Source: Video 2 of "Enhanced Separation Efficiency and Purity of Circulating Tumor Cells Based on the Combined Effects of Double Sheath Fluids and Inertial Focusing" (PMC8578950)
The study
The authors built a PDMS chip with two connected spiral microchannels (500 µm wide, 170 µm high) and two sheath-fluid inlets, meant to sort cells by size using inertial focusing and deflection of the flow where the channel splits. They test it with microspheres, cultured tumour cells spiked into blood, and patient blood.

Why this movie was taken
It is the test with tumour cells in blood. Cultured human MCF-7 cells were spiked into healthy human blood diluted 10-fold and pumped through the chip; the text gives sample, 1st sheath and 2nd sheath at 300, 900 and 600 µl/min. High-speed camera, apparently bright field, grey; no fluorescent marker is visible in the frames supplied. Two places are filmed, apparently one after the other: the first bifurcation (branches labelled "Inner outlet", which should lead to the second spiral, and "1st waste") and the second bifurcation (labelled "2nd waste" and "target outlet"). Dark lines are channel walls. Frame interval and scale are not given.

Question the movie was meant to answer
How are cells of different sizes distributed across the channel at each bifurcation, and which branch does each enter?

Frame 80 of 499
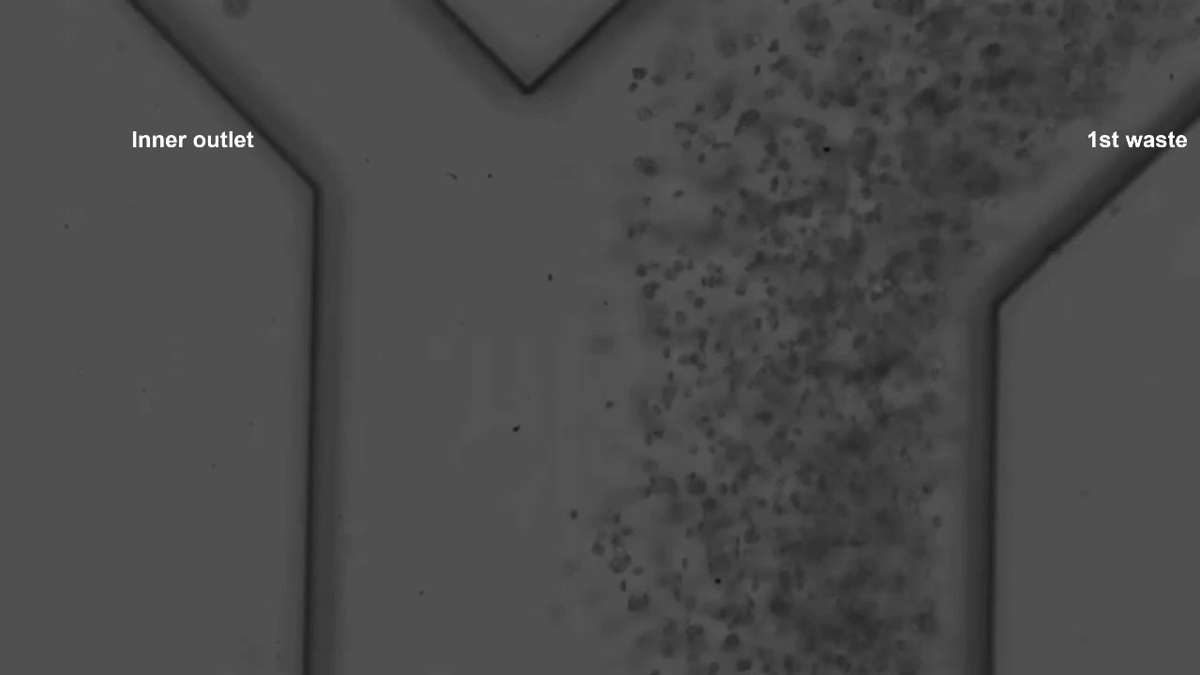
Diluted human blood is being sorted by size here, with red cells vastly outnumbering white cells and the spiked MCF-7 cells. Red cells are deformable discs about 8 µm across, most white cells are somewhat larger, and cultured MCF-7 cells are typically 15-20 µm. In curved channels generally, the secondary (Dean) flow carries small cells around the cross-section, while inertial lift, which rises steeply with cell size, holds large cells near the inner wall. The test is whether MCF-7 cells separate from the blood cells before the channel splits, and which branch each population enters.

At this first bifurcation, the blood cells already form a dense band in the outer half of the channel and extend into the 1st waste branch. Most resolvable cells are small, some round and others narrow, as expected of red cells seen at different orientations; blurred neighbours show that the band spans much of the channel depth. The inner half is almost cell-free, probably filled largely by sheath fluid. Its few tiny specks resemble others outside the channel, so they are weak candidates for cells. I cannot identify an MCF-7 cell: the larger dark patches in the band could be overlapping blood cells. Blood-cell depletion is therefore visible, but tumour-cell recovery is not yet shown.

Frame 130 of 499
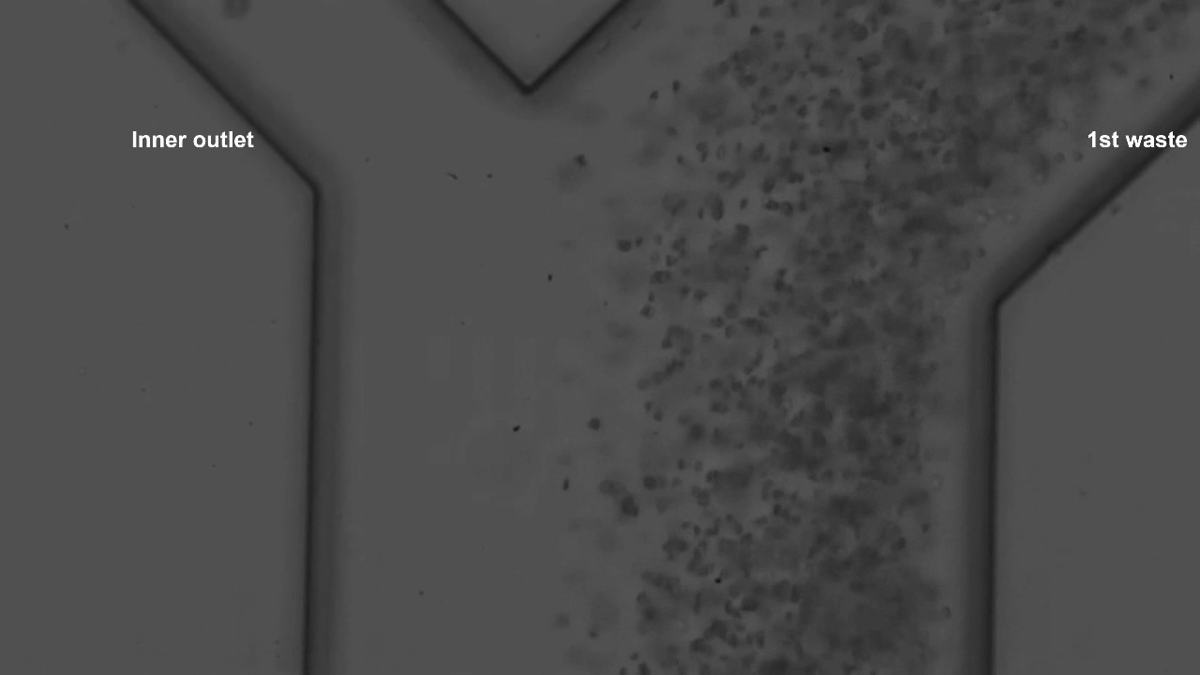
Blood cells keep being routed into the 1st waste, and the sorting looks steady: individual cells are replaced from frame to frame, yet the band holds the outer half of the channel and bends into that branch. Its inner edge frays only because scattered cells come and go, with no lasting drift. Some of these outliers are blurred, so they lie away from the focal plane; Dean flow near the floor or ceiling probably carries them inward. A thin, cell-poor strip along the outer wall fits wall-induced lift, though Dean flow could also help clear it.

Most stray cells near the divider stay on its waste side, but leakage has just begun: one faint, blurred cell drifts past the divider tip on the other side and is now inside the inner outlet. Its blur fits a cell carried inward near the floor or ceiling. The tiny specks in the inner half have not moved, so they are fixed debris, not the possible cells I allowed earlier. Larger dark objects at the band's edge could be overlapping blood cells, so MCF-7 routing remains unshown.

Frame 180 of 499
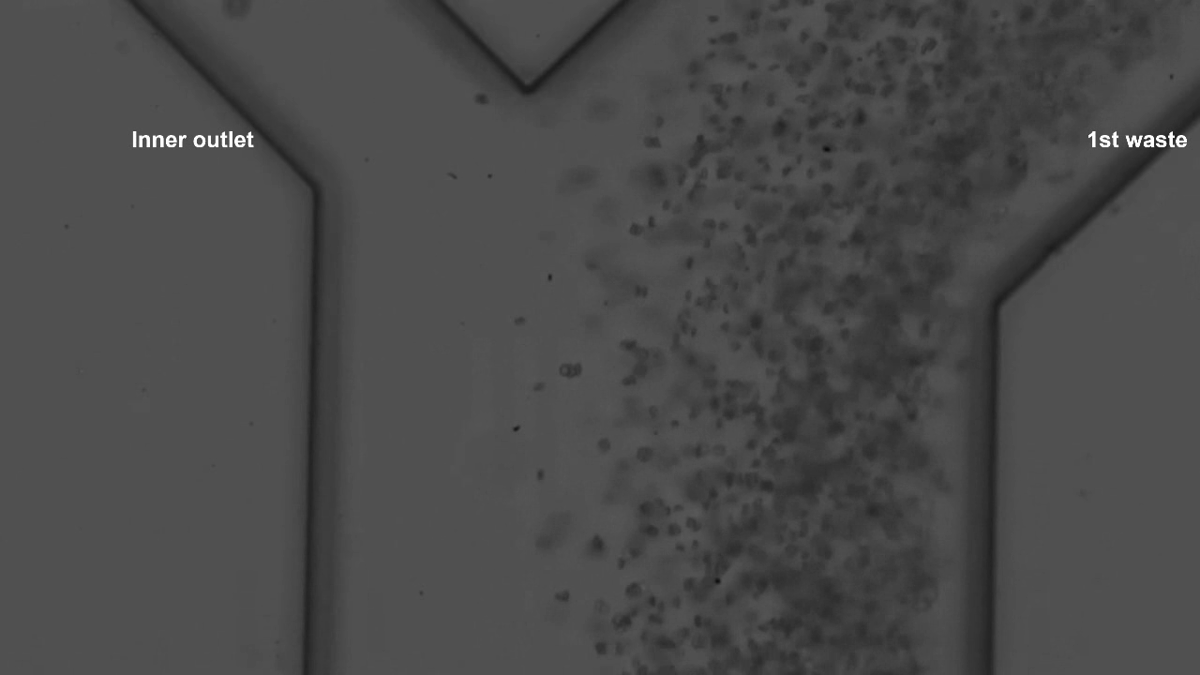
Two large, round cells now separate from the blood cells and enter the inner outlet, the first MCF-7 candidates. One travels alone, roughly a quarter of the channel width from the inner wall; the other runs at the fringe of the blood cells and slips past the divider on its inner side. If the channel is 500 µm wide, both are about 16-17 µm across, close to the 18 µm mean measured for MCF-7 (PMC13118628). Both are blurred, but defocus alone is a poor explanation: blurred blood-sized strays reach only about 10-13 µm and block several times less light. Large monocytes or out-of-focus clumps remain possible. Strong inertial lift probably holds the inner one there. A small sharp cell behind it gains on it, as expected if the large cell rides in slower flow nearer the floor or ceiling.

Blood-cell removal is efficient but not perfect: the main band still bends into the 1st waste, while that small follower and a few other blood-sized cells also take the inner outlet. In the current frame, one small dark cell sits just past the divider on that side. An upstream object with two joined rounded outlines is probably a pair of blood cells.

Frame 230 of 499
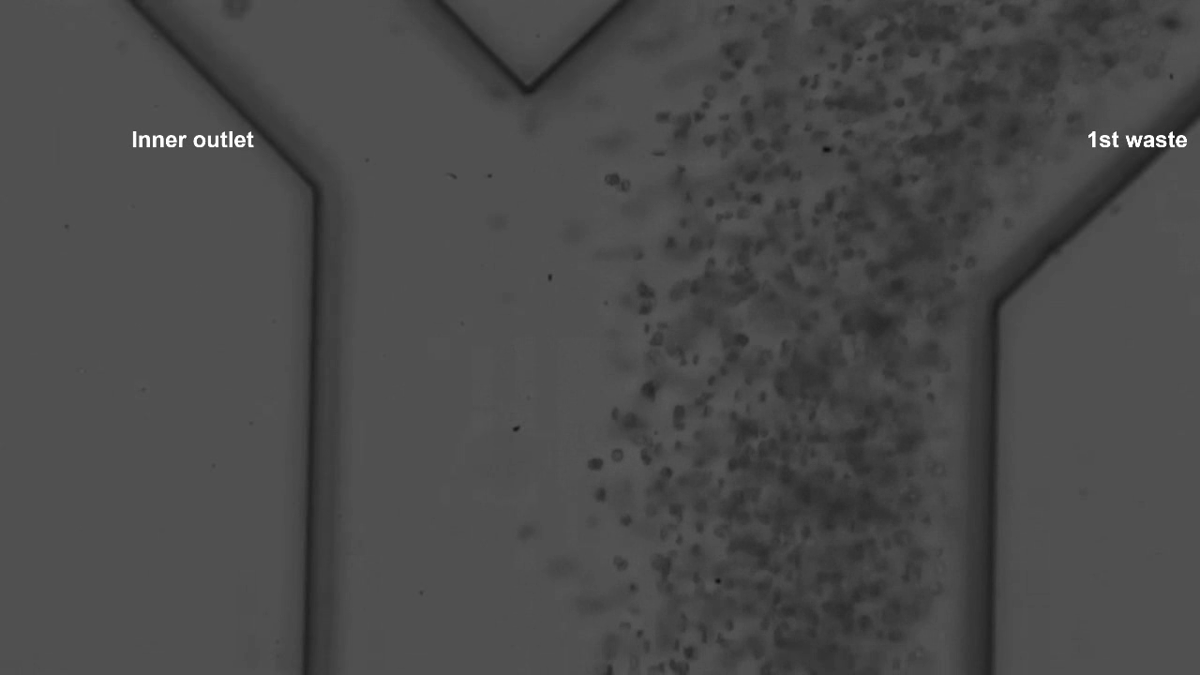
Blood-cell leakage picks up while the main sorting stays at steady state: roughly ten small cells slip past the divider into the inner outlet, most of them close along its wall, yet the replaced band keeps its position and still turns into the 1st waste. The cell-poor strip along the outer wall persists too, so the focusing forces, not a passing surge, probably set both edges.

The leaking cells are mixed: the earlier ones are mostly sharp, later ones mostly blurred, and blurred cells still lie well inward of the band in the current frame. Dean flow near the floor or ceiling probably carries the blurred ones; sharp ones nearer the focal plane may be cells pushed out of the crowded band or lagging in their migration. A dark pair near the band's inner edge upstream of the divider looks like two joined blood-sized cells.

No further large, round cell crosses the inner half, although a cell takes about 25 frames to cross this view and so could not pass there unseen. A tumour cell inside the dense band could still be hidden.

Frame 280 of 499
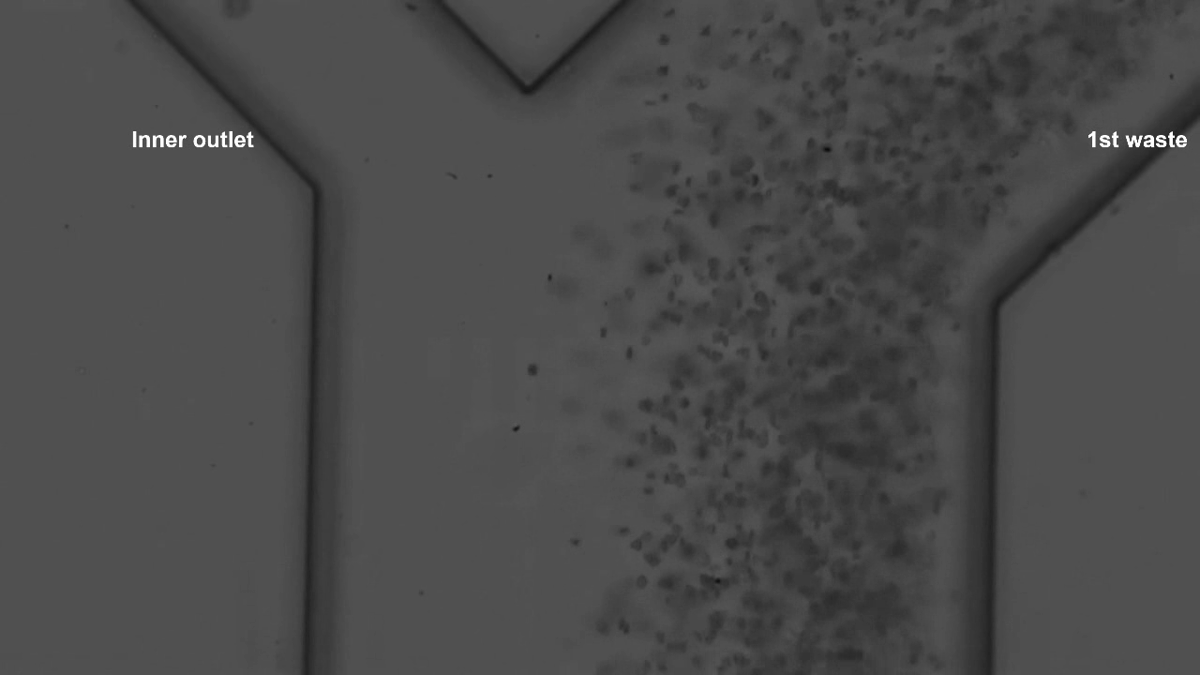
Leakage into the inner outlet continues at a lower rate while the main blood band still turns steadily into the 1st waste. Several blurred blood-sized cells round the divider first; later, two sharp small cells enter the inner outlet. One of these sharp cells runs only about a fifth of the channel width from the inner wall, slightly deeper than the large candidate did, and the other lies beside the divider wall inside the branch in the current frame. A third compact cell is still upstream.

Floor or ceiling Dean flow alone does not explain the sharp cells. Assuming a 500 µm channel, they are only about 6-8 µm across, nearer red cells than the 10 µm mean measured for white cells (PMC13118628), so strong inertial lift is an unlikely reason. They may be red cells that lag in their sideways migration; in another double-spiral chip, such lagging cells are inferred to crowd the tumour-cell stream near the inner wall (PMC13118628).

Position near the inner wall therefore does not identify an MCF-7 cell by itself; size must go with it. No new large, round cell appears.

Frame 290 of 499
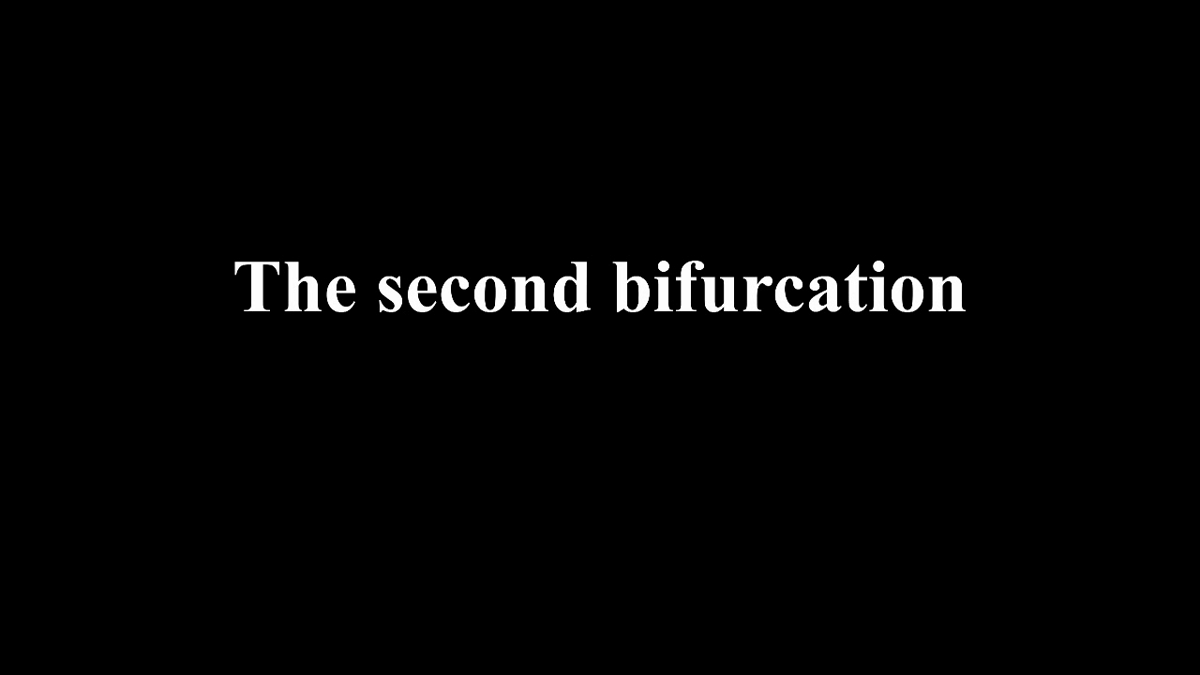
No new cell behaviour is shown here: the last view of the blood cells is simply held, not a halt in flow, and then a title moves us to the second bifurcation. The first bifurcation therefore leaves us with strong blood-cell depletion, a modest leak of blood-sized cells into the inner outlet, and two large, round MCF-7 candidates that took the same branch.

If the inner outlet feeds the second spiral as described, the cells arriving there should be a sparse mixture: stray red cells, probably white cells, and any MCF-7 cells that were held near the inner wall. The second sheath presumably gives them a fresh stream to separate across. White cells and MCF-7 cells are closer in size than red cells and MCF-7 cells, so this is probably the harder sort. With few blood cells in the way, objects around 15-20 µm should be easier to recognise, and which branch they take would test whether the candidates' size separates them from white cells as well.

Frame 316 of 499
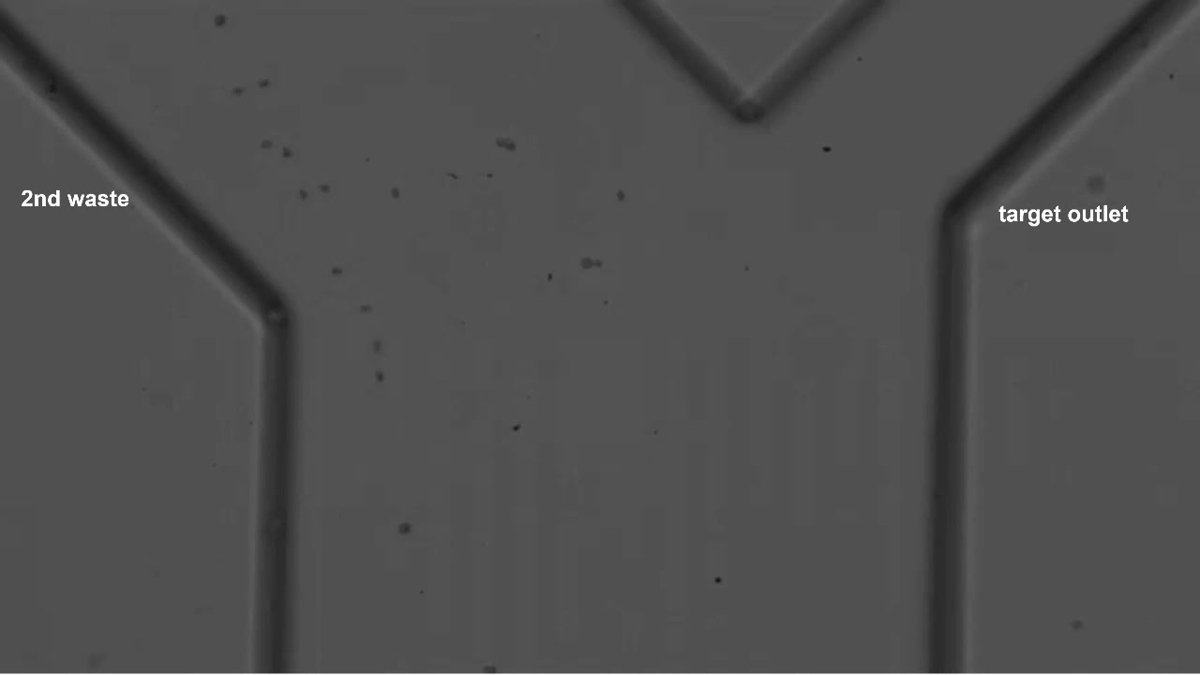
The second bifurcation receives a far sparser blood-cell population than the first, consistent with most red cells having left through the 1st waste. The remaining small cells do not scatter evenly: many form a loose file set off from the wall on the waste side, and that file bends into the 2nd waste. Dean flow carrying these smaller cells toward the outer half, with the second sheath filling the other side, would probably produce this pattern, although one frame cannot show their paths.

A few objects lie nearer mid-channel, still on the waste side of the divider tip. One has a rounded body joined to a smaller one, perhaps a white cell with a red cell or platelet. If the channel is 500 µm wide here, its body is roughly 10 µm across, small for MCF-7. The target side holds only tiny dark specks, which may be stuck debris. No cell as large as the two candidates at the first bifurcation is present yet, so MCF-7 routing at this second split remains unshown.

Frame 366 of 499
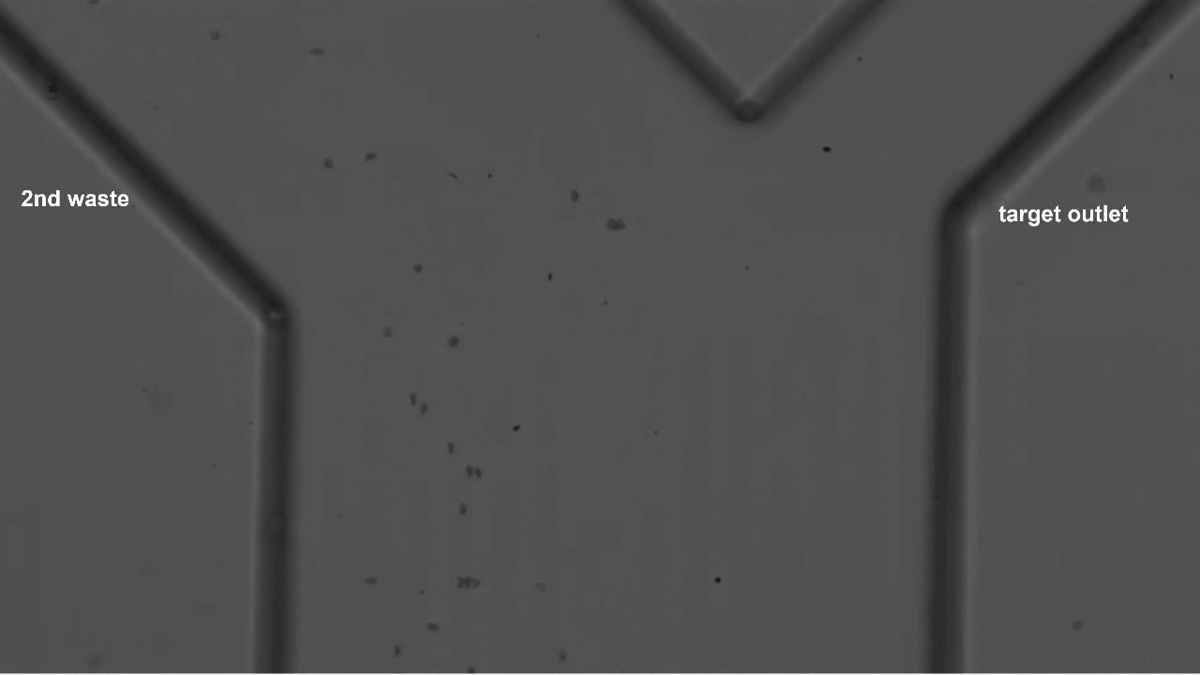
The second bifurcation is now shown routing small blood cells into the 2nd waste: a loose three-cell cluster and a rounded cell beside it stay neighbours from the upstream channel into that branch. This turns the earlier snapshot into real paths. The cells keep to a loose band between the waste-side wall and mid-channel, as expected if Dean flow carries small cells outward and the sheath occupies the target side.

The rounded cell with a smaller attachment also veers toward the waste. A later object nearer mid-channel does the same and slows as the channel widens, while its waste-side neighbour overtakes it, probably because flow is slower approaching the divider. It looks round, then elongated and two-lobed, so it is probably a tumbling cell pair. Assuming a 500 µm channel, it measures about 13 by 9 µm.

The target-side specks never move, confirming debris. No cell enters the target outlet, so MCF-7 recovery remains unshown.

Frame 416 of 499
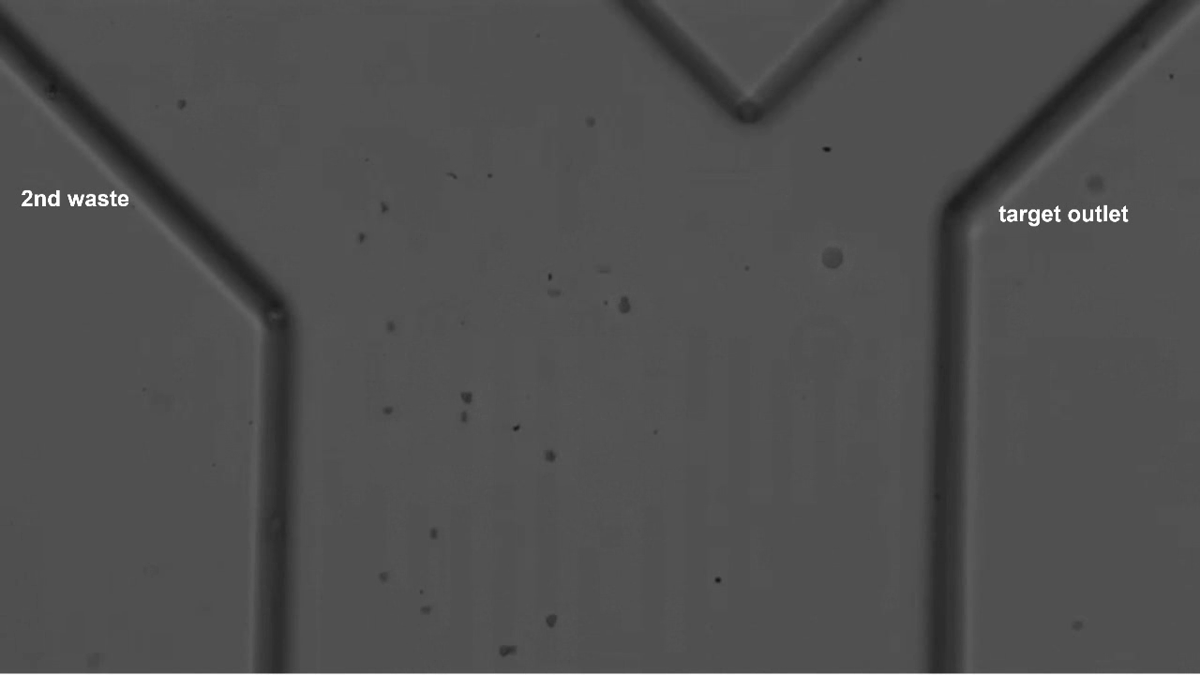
The clearest MCF-7 candidate yet separates from the blood cells: a single round, pale cell travels alone on the target side, about a fifth of the channel width from that wall, and begins veering toward the target outlet. If the channel is 500 µm wide, the cell is about 16-17 µm across, close to the 18 µm mean measured for MCF-7 (PMC13118628) and matching the two blurred candidates at the first bifurcation; its sharper outline makes the size more trustworthy. Strong size-dependent inertial lift probably holds it near the inner wall. A large monocyte remains possible.

The candidate moves more slowly than the two-lobed object nearer mid-channel, which gains on it, consistent with slower flow closer to a wall. Meanwhile, blood cells keep turning toward the 2nd waste, including a row of about four cells, perhaps a short stack of red cells. This row is longer than the candidate yet still goes with the blood cells. Why is unclear: rigid elongated particles in straight channels focus according to their longest dimension (PMC8000912), so the row may be flexible, only loosely held together, or not yet at its resting position. The candidate has not passed the divider, so its entry is likely but not yet shown.

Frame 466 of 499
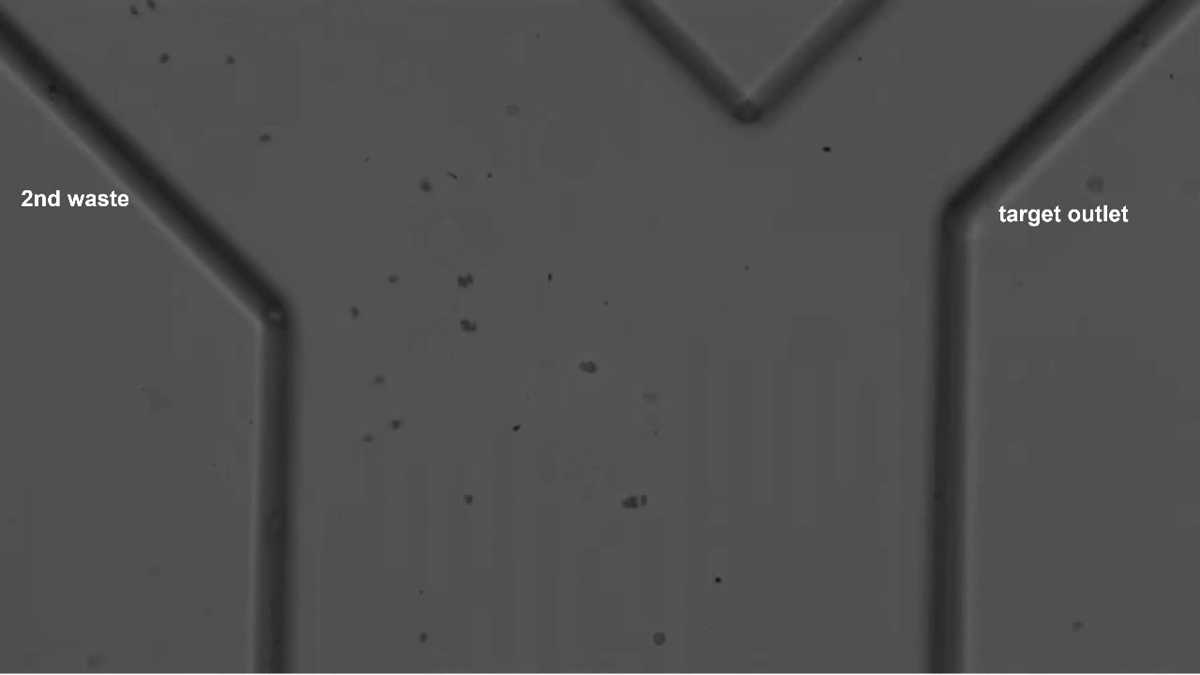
The MCF-7 candidate enters the target outlet: the round, pale cell veered past the divider tip into that branch and then left the view. Its two-lobed neighbour nearer mid-channel bent the other way into the 2nd waste, so the two diverged at the split after travelling almost abreast. Once past the split, the candidate pulled ahead, covering about a fifth more distance than its neighbour, probably because flow speeds up in the narrower target branch and the cell has left the slow flow near the wall.

Behind it, single and grouped blood cells keep turning toward the waste, and no other cell appears on the target side. A cluster in the current frame is slightly longer than the candidate was wide, assuming a 500 µm channel, yet it remains on the waste side. Length alone evidently does not send a group of cells to the target, but the cells may be only loosely associated, so each may respond to the flow as a small cell.

One unstained cell demonstrates the route, not its reliability, and a large monocyte remains possible.

